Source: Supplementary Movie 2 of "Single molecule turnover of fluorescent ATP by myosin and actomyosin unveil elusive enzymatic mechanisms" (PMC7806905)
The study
The authors use TIRF microscopy, which lights only a thin layer next to the glass, to watch a fluorescent ATP analogue (Alexa647-ATP) bind to and leave single myosin motors, with or without actin. The proteins are purified from rabbit fast skeletal muscle; no cells are filmed.

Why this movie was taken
It is the recording with actin present. Heavy meromyosin (HMM, a two-headed myosin fragment) was placed on a silanized glass surface by way of actin filaments, followed by a wash at low ATP. Grey spots are Alexa647 fluorescence from the labelled nucleotide, at 10 nM or less. There are two panels, apparently the same field: left without overlay, right with yellow dashed lines marking the actin filament positions. Exposure 50 ms per frame, about 15 min in total, with elapsed seconds printed; playback is sped up about 5 times. Scale bar 5 µm.

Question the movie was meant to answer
Where on the surface does fluorescent nucleotide appear when actin is present, how often, and how long does each spot last?

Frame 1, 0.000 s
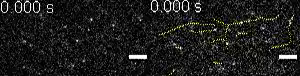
Each spot is probably one Alexa647-ATP, or its hydrolysed product, held still long enough to register in a 50 ms exposure; free nucleotide diffuses too fast to form a spot. The possible hosts are HMM molecules, each with two catalytic heads, delivered to the silanized glass on actin filaments, so motors should be concentrated along the marked filament paths. Actin and HMM are themselves unlabelled in this signal.

From other work, ATP binding weakens a head's grip on actin; the head hydrolyses ATP, and rebinding to actin speeds phosphate release, the slow step for myosin alone, before ADP leaves. A head without actin keeps its nucleotide for roughly half a minute on average (0.03 per second in cardiac heads). Skeletal actomyosin in solution can turn over at about 50 per second, and 10 to 100 times slower when the lever arm is held, so stays of about 0.2 to 2 s. A third kind of stay, 2 to 5 s, has been attributed to ATP held on myosin outside the active site [PMC11615843]. At 10 nM or below, a head probably waits a minute or more for a labelled ATP, so most heads should be empty and rigor-bound to actin.

That fits the sparse occupancy here: about ten spots rise above background, and most of the filament length has none. Roughly half lie on or beside marked actin, including the right arm of the long filament, the right-hand filament, the neighbouring filament's end and the lower stem of the branching filament. The others lie 1 µm or more away, where nucleotide could be on stray HMM or stuck to the glass. A single frame gives position but not dwell time.

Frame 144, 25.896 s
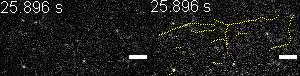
Individual nucleotides are binding and leaving: most of the starting spots have been replaced within 26 s, and at 21 s few hosts, on or off actin, are bright.

The host on the lower stem of the branching filament is the exception. It carries nucleotide throughout, strongest in the first 12 s and weaker, but still present, at 21 s. At this ATP level a head that empties should stay dark for far longer than a second or two, so a signal this continuous suggests nucleotide held by a head poorly engaged with actin, several unresolved HMMs overlapping in time, or nucleotide stuck to the glass. Dye flicker could explain the changes in brightness.

On the central segment, nucleotide is present for about 3 s near 8 s, gone at 13 s and seen once more near 18 s. Stays this short suit either actin-activated turnover or the 2 to 5 s binding outside the active site; the return suggests a reusable HMM, though dye blinking could mimic it. Other spots on the long filament are seen only briefly.

A site about 3 µm beyond the isolated short segment, off any marked actin, is lit from 0 to 11 s and again from about 22 s, including now, so recurrence alone does not identify actin-bound myosin; stray HMM could explain it.

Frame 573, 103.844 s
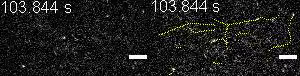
Nucleotide is now being caught along actin at several separate hosts. Between 26 and 104 s the right arm of the long filament is occupied for a moment near 52 s and for about 7 s from 70 s, and the neighbouring filament's bend for about 6 s from 83 s; the left arm carries nucleotide off and on from 59 to 83 s. That is what HMM heads strung along actin should give if each binds a labelled ATP rarely, although stays of 6 s or more are already long for actin-activated release.

The side branch differs. One site about 1 µm in from its tip loads at 77 s and is bright in every view, about 1.6 s apart, up to 104 s. A head releasing and catching labelled ATP at this concentration could not refill every gap, so this is one continuous stay, or overlapping stays on heads too close to resolve. The duration matches basal turnover by a head held off actin. The tip itself is lit for only about 3 s near 76 s, so it has its own binding site. A spot near there at 39 s, about half a micrometre from either, is probably another molecule.

The lower stem of the branching filament keeps a weaker, flickering signal until about 54 s and again for parts of the next 50 s. The small segment at the field's edge is occupied, often weakly, from 80 s onward.

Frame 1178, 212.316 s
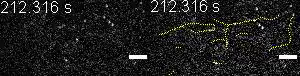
Labelled nucleotide leaves the side-branch site in two steps. Its signal drops to about half near 118 s and vanishes by 154 s, 76 s after loading. Two nucleotides released one after the other, from both heads of one HMM or from two HMMs closer than about 0.3 µm, explain this best; partial loss of dye brightness is possible. Tens of seconds each fits basal turnover: release is random, so with a mean near 30 s some stays should exceed a minute.

Other hosts also hold nucleotide far longer than actin-activated turnover allows. The right arm of the long filament is occupied in every view from 115 to 166 s and the middle of the right-hand filament from 117 to 175 s. The isolated short segment's end fills from 149 to 175 s and refills at 209 s.

The lower stem of the branching filament carries a weak, flickering signal in most views. Gaps of only a second or two are too short for one head to reload at this ATP level, so flicker of held or stuck nucleotide, or a cluster of heads, is likelier. The right-hand filament's lower end shows separate stays, 173 to 178 s and 188 to 199 s, which suits a reusable motor.

The brightest spots at 212 s include a pair about 2 and 2.5 µm off the long filament. One matches a site lit from 171 to 184 s and refilled at 198 s, so stray HMM or sticky glass still contributes.

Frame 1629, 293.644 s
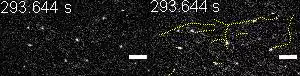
Hosts on most of the longer filaments hold nucleotide at 293 s, a modest rise: about ten spots per view now against seven or eight near 238 s. Independent, rare binding bunches by chance, so this need not mean that binding has sped up.

The isolated short segment's end gives the longest record. It is occupied in nearly every view from 209 to 293 s, at a level that rises and falls several times. One head at basal turnover would usually empty sooner, and one head could not reload at once at this ATP level, so overlapping stays on the two heads of an HMM, or on clustered HMMs, are more probable; a stuck nucleotide is possible.

Certain places keep being reused. Along the right arm of the long filament, one host is occupied until 230 s and again from 255 to 266 s, another some 5 µm away from 242 to 264 s, and further sites light near 280 and 293 s, so several motors take turns. The neighbouring filament's bend fills at about 281 s and stays occupied. The lower stem of the branching filament flickers between faint and bright in most views.

Away from actin, one of the earlier pair stays lit until about 241 s, 43 s in all, as stray HMM at its basal rate would do, though sticking is equally possible. Other off-actin spots at 265 and 293 s show that this background continues.

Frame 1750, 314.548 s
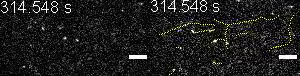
Two hosts on actin change state independently within a few seconds. The end of the isolated short segment, occupied since 209 s and brighter since about 288 s, empties near 313 s. On the side branch, the site about 1 µm in from the tip, dark since 154 s, loads at about 305 s and is bright from 308 s onward. Renewed occupancy there after 150 s argues against one permanently stuck nucleotide and favours reusable HMM.

More than 100 s of near-continuous signal at the isolated segment is far too long for actin-activated turnover and long even for one basal turnover, so overlapping stays on two heads, or on neighbouring HMMs, are probable. The brightening near 288 s would then be a second nucleotide arriving.

Elsewhere occupancy is shorter: the right arm of the long filament is dark by 297 s and the right-hand filament's lower end, loaded for about 12 s, empties at about 295 s. A site near the junction, on the right arm, lights only at 300 to 302 s. The neighbouring filament's bend holds nucleotide without a break through this interval, dimmer in some views, as one slow head would.

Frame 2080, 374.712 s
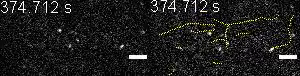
Nucleotides leave some hosts while others keep theirs. The neighbouring filament's bend empties at about 338 s after an unbroken stay of nearly 60 s. The side-branch site loses about half its signal near 318 s but stays occupied, weakly, in almost every view to 375 s. One of two nucleotides leaving the same place explains this, and the remaining long stay suits a head poorly engaged with actin.

The right-hand filament's lower end is lit near 325 s, dark from 336 to 365 s, then bright and elongated at 374 s, so two nearby HMMs, or both heads of one plus a neighbour, may be loaded. The lower stem of the branching filament still flickers weakly in most views.

Along the short central segment, nucleotide appears partway at 336 s and at the tip from 338 to 346 s, about 1 µm apart. Separate HMMs are likelier than one moving. The far end of the isolated short segment is loaded from 350 to 366 s, again a different motor from the end that emptied earlier.

Beside the middle of the right-hand filament, a site dark since the start begins to show nucleotide at about 314 s and flickers on and off through 374 s. Gaps of seconds are too short for one head reloading, so flicker of held nucleotide, or several hosts, is probable. Off actin, one of a pair seen at 325 s is dark at 336 s and back at 346 s, so reuse still does not prove actin attachment.

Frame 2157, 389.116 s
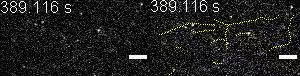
Closely placed motor sites appear to release nucleotide in turn while others load. The elongated signal at the right-hand filament's lower end halves by 376 s and is gone by 378 s, as expected if two loaded HMM heads or neighbours empty separately. Few hosts are bright at 379 s, but several, including the side branch and the lower stem of the branching filament, still hold nucleotide weakly.

New stays then begin. A host on the left arm of the long filament loads at about 379 s and is bright in every view to 389 s. The central segment's tip, dark at 384 s, is occupied from 385 s, matching its use near 340 s. The tiny segment below the left arm holds nucleotide weakly until a last bright view near 385 s, and a spot just beyond the isolated short segment is seen only then. The side-branch site has kept its signal since 305 s, over 80 s, which points to a slow head off actin, overlapping stays or stuck nucleotide rather than actin-activated release.

Beside the right-hand filament, the mid-length site is dark at 376 and 379 s, then lit at 381 s, continuing its flicker. Well off actin, another site lasts only about 2 s near 385 s. That is as short as actin-activated turnover, so brevity does not prove actin attachment either; brief sticking or ATP held outside the active site would look the same.

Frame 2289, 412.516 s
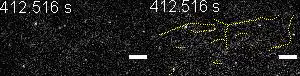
Several hosts keep their nucleotide through this interval. The near-emptiness at 404 s lasts a single view and dims the occupied hosts together, so it is a brief imaging fade, not release.

The central segment's tip, loaded at about 385 s, stays occupied to 411 s, about 26 s, and is dark at 412 s. The host on the left arm of the long filament, loaded at 379 s, is still bright now, weaker only near 401 to 404 s. Both stays are about what basal turnover predicts and far longer than actin-activated release, so heads poorly engaged with actin are probable.

Two older signals end. The side-branch site empties near 399 s after more than 90 s, and the lower stem of the branching filament, lit in most views since the start, goes dark after 407 s. Its long flicker and sudden end suit a few dyes on slow or damaged heads, or stuck to the glass, finally released or bleached; loss of the HMM itself cannot be excluded.

A shorter stay appears at the right-hand filament's lower end, 396 to 399 s. By 408 s the small segment at the field's edge has reloaded, as has a site about 2 µm beside the right arm, probably stray HMM or sticking; both persist at 412 s.

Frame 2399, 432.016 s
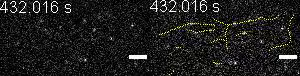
Turnover continues at reused sites. On the central segment a second host, about 1 µm along from the tip that emptied at 411 s, loads at about 417 s and stays occupied to 432 s, varying in brightness but without a clear gap. Two separate HMMs used in succession explain this better than one head reloading, and the length of the new stay suits a head poorly engaged with actin.

The left-arm host empties at about 425 s, having held nucleotide since 379 s. About 46 s is far longer than actin-activated turnover would predict but ordinary for basal turnover, whose single stays vary widely around half a minute. Elsewhere on actin, occupancy is brief: the side-branch tip is lit only near 428 s, and the small segment at the field's edge has emptied by 416 s. The right arm of the long filament gains nucleotide at about 427 s and holds it at 432 s.

By 432 s the brightest nucleotides include several 1.7 to 4 µm off marked actin. The site about 2 µm beside the right arm, loaded since 409 s, empties near 427 s. An 18 s stay there is no shorter or longer than many on actin, so neither reuse nor duration yet identifies actin-bound myosin.

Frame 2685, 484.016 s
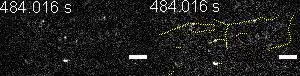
HMM sites cycle between empty and loaded: few hosts are bright at 458 s, then several fill by 484 s. The isolated short segment carries nucleotide from about 450 to 465 s, appears empty at 468 s, and is bright and elongated from 481 s. Its extra size suggests two neighbouring HMMs, or both heads of one plus a neighbour, loaded together. The side branch also loads at about 482 s, so three hosts fill within 3 s; with rare, independent binding this can happen by chance.

The central segment holds nucleotide at one point from 417 to 455 s, then loses it. From 471 to 481 s the occupied site is about 1 µm along, favouring a separate motor. The right arm of the long filament has a host loaded from 461 s and still occupied at 484 s, 23 s, too long for actin-activated turnover. The neighbouring filament's bend is bright in only one view, at 476 s, and by 484 s the long filament's left arm, about 2 µm away, is loaded; so brief a stay suits actin-activated release or transient ATP held outside the active site.

Off actin, a very bright spot at 468 s, in line with the isolated segment and about half a micrometre from the 432 s site, is gone by 471 s, showing that binding away from marked filaments can be equally brief.

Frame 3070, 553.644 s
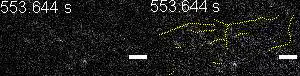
Most HMM hosts on actin release their nucleotide, and little reloading replaces it: from about 527 to 550 s the field is at its emptiest for any comparable stretch so far, three to five spots per view. The pause is not deep enough to need a cause other than chance.

On the isolated short segment, the elongated signal shrinks by 495 s, as if one of two loaded heads or neighbours emptied first. The remaining site is occupied in nearly every view to about 541 s, dimmer at the end. About 60 s since loading is far too long for one actin-activated turnover. A head not engaged with actin, turning over at the basal rate, or overlapping stays on two heads, is more probable.

The side branch carries two separate nucleotides, at its tip and about 1 µm in, from 482 s; the inner one leaves near 514 s and the tip near 520 s, which supports separate HMMs with slow release. A site at the junction of the long filament holds nucleotide from 497 to 530 s. A host on the branching filament's stem is loaded only from 506 to 510 s, a brevity that fits actin activation or ATP held outside the active site.

About 3 µm beyond the isolated segment and in line with it, one off-actin site is lit near 506 s, dark from 519 to 542 s, and lit again from 551 s, probably stray HMM, unmarked actin or a sticky patch.

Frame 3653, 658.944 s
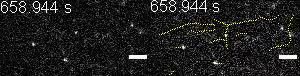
HMM along actin reloads with labelled nucleotide after a sparse phase: few filament sites are bright near 589 s, but by 641 s many are, with 11 to 16 spots per view.

The isolated short segment shows separate hosts. Nucleotide sits at one end from 604 to 610 s and then, from 620 s, about 2 µm away at the other end, where it remains through 659 s. Two HMMs are likelier than one moving. The second site's 39 s suits a head poorly engaged with actin; the first stay of about 6 s is short enough for ATP held outside the active site, or for a basal stay that ended early.

The side-branch tip is loaded from 554 to 583 s, then a site about 1 µm along it from 604 to 626 s, with the tip reloading at 617 s, so both are occupied together and must be separate motors. The tiny segment below the left arm is lit briefly at 572 to 575 s and reloads at 634 s, brightly and without a break. The right-hand filament's upper part is occupied from 589 to 612 s, its lower end from 618 to 628 s, and the central segment from 617 to 653 s.

By 659 s the branching filament is loaded above the side branch. A site about 2 µm off the right-hand filament is also occupied, so off-actin binding continues.

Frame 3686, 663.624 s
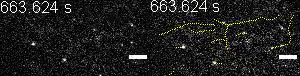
HMM along actin releases nucleotide within a few seconds at some hosts, now that views come about 1.5 s apart. The host above the side branch, loaded at 659 s, is weaker at 660.5 s and dark by 662 s. A second site about 1 µm along the tiny segment is lit only at 660.5 s. These short stays fit actin-activated release under strain, but ATP held outside the active site, or blinking, could give the same. Bleaching is a poor explanation if the dye is as stable as in later work by related methods, about 0.004 per second [PMC11615843].

The central segment, empty at 659 s, is bright and elongated at 660.5 s, perhaps with nucleotide on two neighbouring heads, then weaker but clearly occupied through 663.6 s. One nucleotide leaving while another stays would explain this.

Other hosts hold on: the tiny segment's end remains bright throughout, and the isolated short segment dims, then brightens without clearly emptying, so reloading there is unproven. These heads may be poorly engaged with actin. By 663.6 s two sites nearly 3 µm apart are loaded on the right-hand filament's lower arm, probably separate HMMs.

Off actin, one site persists while another is lit only at 660.5 s, so brevity is still not diagnostic.

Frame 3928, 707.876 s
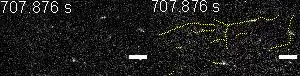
Two HMM sites on the isolated short segment now carry labelled nucleotide at the same time, the clearest evidence so far that this filament holds separate motors. The end loaded at 663 s is empty by 672 s, and the whole segment looks dark at 678 s. The opposite end, about 2 µm away, loads by 687 s, both ends are occupied from about 690 to 701 s, and only the later-loaded one remains at 708 s. Independent release and reloading explains this better than one motor moving.

The tiny segment's end loses nucleotide in two steps: its signal, bright since 634 s, drops to about half near 670 s and vanishes by about 691 s. Two nucleotides, on both heads of one HMM or on close neighbours, probably leave one after the other, each after tens of seconds, the time expected of heads not engaged with actin. A site more than 1 µm along lights only at 701 s, probably another HMM.

Shorter stays appear on the branching filament's stem, from about 687 s, and at the side-branch tip near 687 to 693 s. The central segment, loaded since 661 s, empties by about 671 s; 10 s is long for actin-activated release. By 708 s the long filament's right arm and mid right-hand filament are loaded.

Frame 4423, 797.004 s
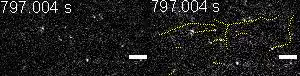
HMM along actin passes through a sparser phase near 724 s, then reloads at different hosts in turn, and several of the new stays are long. The neighbouring filament's bend fills at about 756 s and carries nucleotide in every view to 797 s, 41 s, with a larger signal in the last views. A second head or nearby HMM may have loaded.

The central segment is occupied almost continuously from 731 s, the right-hand filament's upper part from 744 to 793 s, and the long filament's right arm from 739 to 772 s. All are far beyond actin-activated turnover. Heads poorly engaged with actin, each keeping nucleotide for a basal turnover of tens of seconds, explain this most simply; the central segment's varying brightness also allows overlapping stays.

Other hosts turn over faster. The tiny segment's end is loaded for about 13 s from 748 s. The right-hand filament's lower end is lit from 739 to 744 s, for about 3 s near 773 s and again at 797 s after dark gaps of over 20 s, which favours reloading. At 797 s the side branch carries nucleotide near both tip and base, consistent with separate motors. The isolated segment's far end, loaded since 687 s, empties at about 720 s, but a bright site several micrometres beyond it shows off-actin binding continues.

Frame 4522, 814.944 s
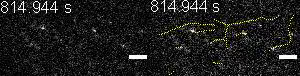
Several HMM hosts hold nucleotide through an interval in which others release and load. The neighbouring filament's bend carries Alexa647 in every view, 59 s since it filled at 756 s. With rare labelled ATP, a head poorly engaged with actin and turning over at the basal rate is likelier than many rapid reloadings, though clustered heads or sticking are possible. Its signal varies in shape without clearly emptying, so the earlier enlargement is weak evidence for a second loaded head.

The side-branch tip, loaded at 787 s, also stays occupied: it is brightest in some views, including 811 s, and weaker but present at 815 s. The junction of the long filament has held nucleotide since about 792 s, and the central segment keeps its signal, weaker near 800 s and brighter from 806 s. Changes in brightness at these hosts are probably dye fluctuation or a second nucleotide, rather than release and reloading within seconds.

Other hosts on actin do change. The long filament's right arm has emptied by 800 s. The right-hand filament's lower end is loaded to 803 s, indistinct at 806 s and loaded again at 809 s, suggesting blinking more than reloading, which should take longer.

The off-actin site about 3 µm beyond the isolated segment is bright through about 813 s, then goes dark, by release or bleaching.

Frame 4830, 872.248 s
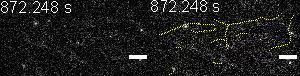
The neighbouring filament's bend, the tiny segment's end and the side-branch tip all lose labelled nucleotide between about 846 and 850 s. The bend had been occupied since 756 s without a clear gap, about 90 s, and the side-branch tip since 787 s, about 60 s. If basal release is random with a mean near half a minute, a few stays this long are expected among many, so single heads not engaged with actin remain possible; overlapping stays on clustered heads, or temporary sticking, would look the same. The tiny segment's end is bright from 822 to 848 s, an ordinary basal stay. Three losses within a few seconds need no common cause.

Other hosts reload. The central segment empties at about 816 s, is dark at 825 s and occupied at the same point from 836 to 846 s, then dark again, while its tip is loaded from 848 to 856 s. On the long filament's left arm, nucleotide sits near the bend from 841 to 851 s, then more than 1 µm away from 861 s, so a separate motor is likely. The small segment at the field's edge is loaded at 853 s, dark at 862 s and loaded again at 872 s. The junction of the long filament is still occupied.

Off actin, a site about 2 µm beside the right arm holds nucleotide from 814 to 870 s, as long as most slow stays on actin.

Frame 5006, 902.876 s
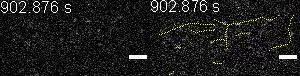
HMM on actin is still loading and releasing labelled nucleotide some 15 min into the recording, so binding as a whole has not run down, although the lower stem of the branching filament has shown only brief signals since 407 s. The left-arm and field-edge hosts empty by 877 s, when few sites are occupied.

The isolated short segment gives the clearest sequence: one end loads by 882 s, both ends (about 2 µm apart) by 886 s, both are dark at 893 s, and the second end alone is bright at 898 s. This repeats the independent use of two separate motors seen near 700 s, now with stays of 2 to 9 s. Stays at the short end of that range fit actin-activated release under strain or ATP held outside the active site.

On the right-hand filament's lower arm, a host is occupied from about 878 to 900 s, which is a basal rather than an actin-activated time. The junction of the long filament empties near 891 s after about 100 s of near-continuous signal. The central segment's tip is occupied from about 890 s.

The view at 901 s is blank across the whole field, probably a brief imaging fade, because weak nucleotide signal at the side-branch tip and central segment is present just before and again at 903 s. An off-actin site clearly lit from 882 to 893 s keeps the same caution: neither reuse nor brevity alone identifies actin-bound myosin.

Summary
Surface-held HMM binds rare Alexa647-ATP, probably hydrolyses it, and lets the nucleotide go; a spot appears while nucleotide is held and vanishes at release. Throughout the movie a limited set of hosts along actin loaded, emptied and reloaded while most filament length stayed dark at any moment. The number of occupied sites fluctuated about as chance predicts, with the quietest stretch at 527–550 s; the blank views at 404 and 901 s were brief imaging fades. Some hosts emptied within seconds (660–662 s), but many held nucleotide continuously for tens of seconds: the side branch from 77 to 153 s and 305 to 399 s, the isolated short segment from 481 to about 541 s, the tiny segment from 634 to 690 s, and the neighbouring filament's bend from 281 to 338 s and 756 to 846 s. Some lost their signal in two steps (118 and 154 s; 670 and 691 s), suggesting two nucleotides at one place. The isolated segment's two ends loaded independently (690–701 s, 886 s), indicating separate motors. The branching filament's lower stem flickered almost continuously until 407 s and then stayed nearly dark, while binding elsewhere continued to the end.

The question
Partly answered. Where: nucleotide is strongly concentrated on actin. Detections per area within 0.3 µm of the marked paths were about 14 times those 1.5–3 µm away. Clear, reused sites also lie off marked actin (212, 468, 814–870 s), so position alone does not prove actomyosin. How often: about eight spots are visible per view, and a reused site typically reloads after some 25 s, with a wide range from under 10 s to over 90 s; close pairs of motors and flicker shorten this. How long: sampled every 1.6 s, many apparent stays last one or two views, some of which may be noise. About one in seven on actin exceeds 10 s, about 7% exceed 20 s, and some last 60–90 s. Off-actin sites here and sites in the companion movie without actin show similar fractions of long stays. At this sampling, actin therefore does not visibly shorten occupancy; stays below about 2 s, where actin-activated release under strain is expected, are poorly resolved and need every 50 ms frame.

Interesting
First, many actin-associated hosts hold nucleotide about as long as basal turnover, near half a minute on average in related cardiac heads [PMC11615843]. They may be heads unable to engage actin, overlapping stays on clustered heads, or stuck nucleotide. I am confident of the long stays, not of the cause. Bleaching probably cuts few of them short if the dye lasts as in that work, about 250 s. An unlabelled-ATP chase and single-headed S1 would help separate the rest.

Second, stays of a few seconds have two candidate causes: actin-activated release slowed by strain, and ATP held on myosin outside the active site, proposed for stays of 2–5 s [PMC11615843]. This movie cannot tell them apart. Full-rate lifetimes with and without actin, and with a blocked active site, would.

Third, off-actin sites bind repeatedly. One lies in line with the isolated segment, about 3 µm beyond it, so unmarked actin, or HMM left where a filament once lay, is possible; others could be stray HMM or sticky glass. Binding is clear; the host is unknown. Surfaces lacking HMM, HMM labelled in another colour, and filaments imaged again at the end would identify it.

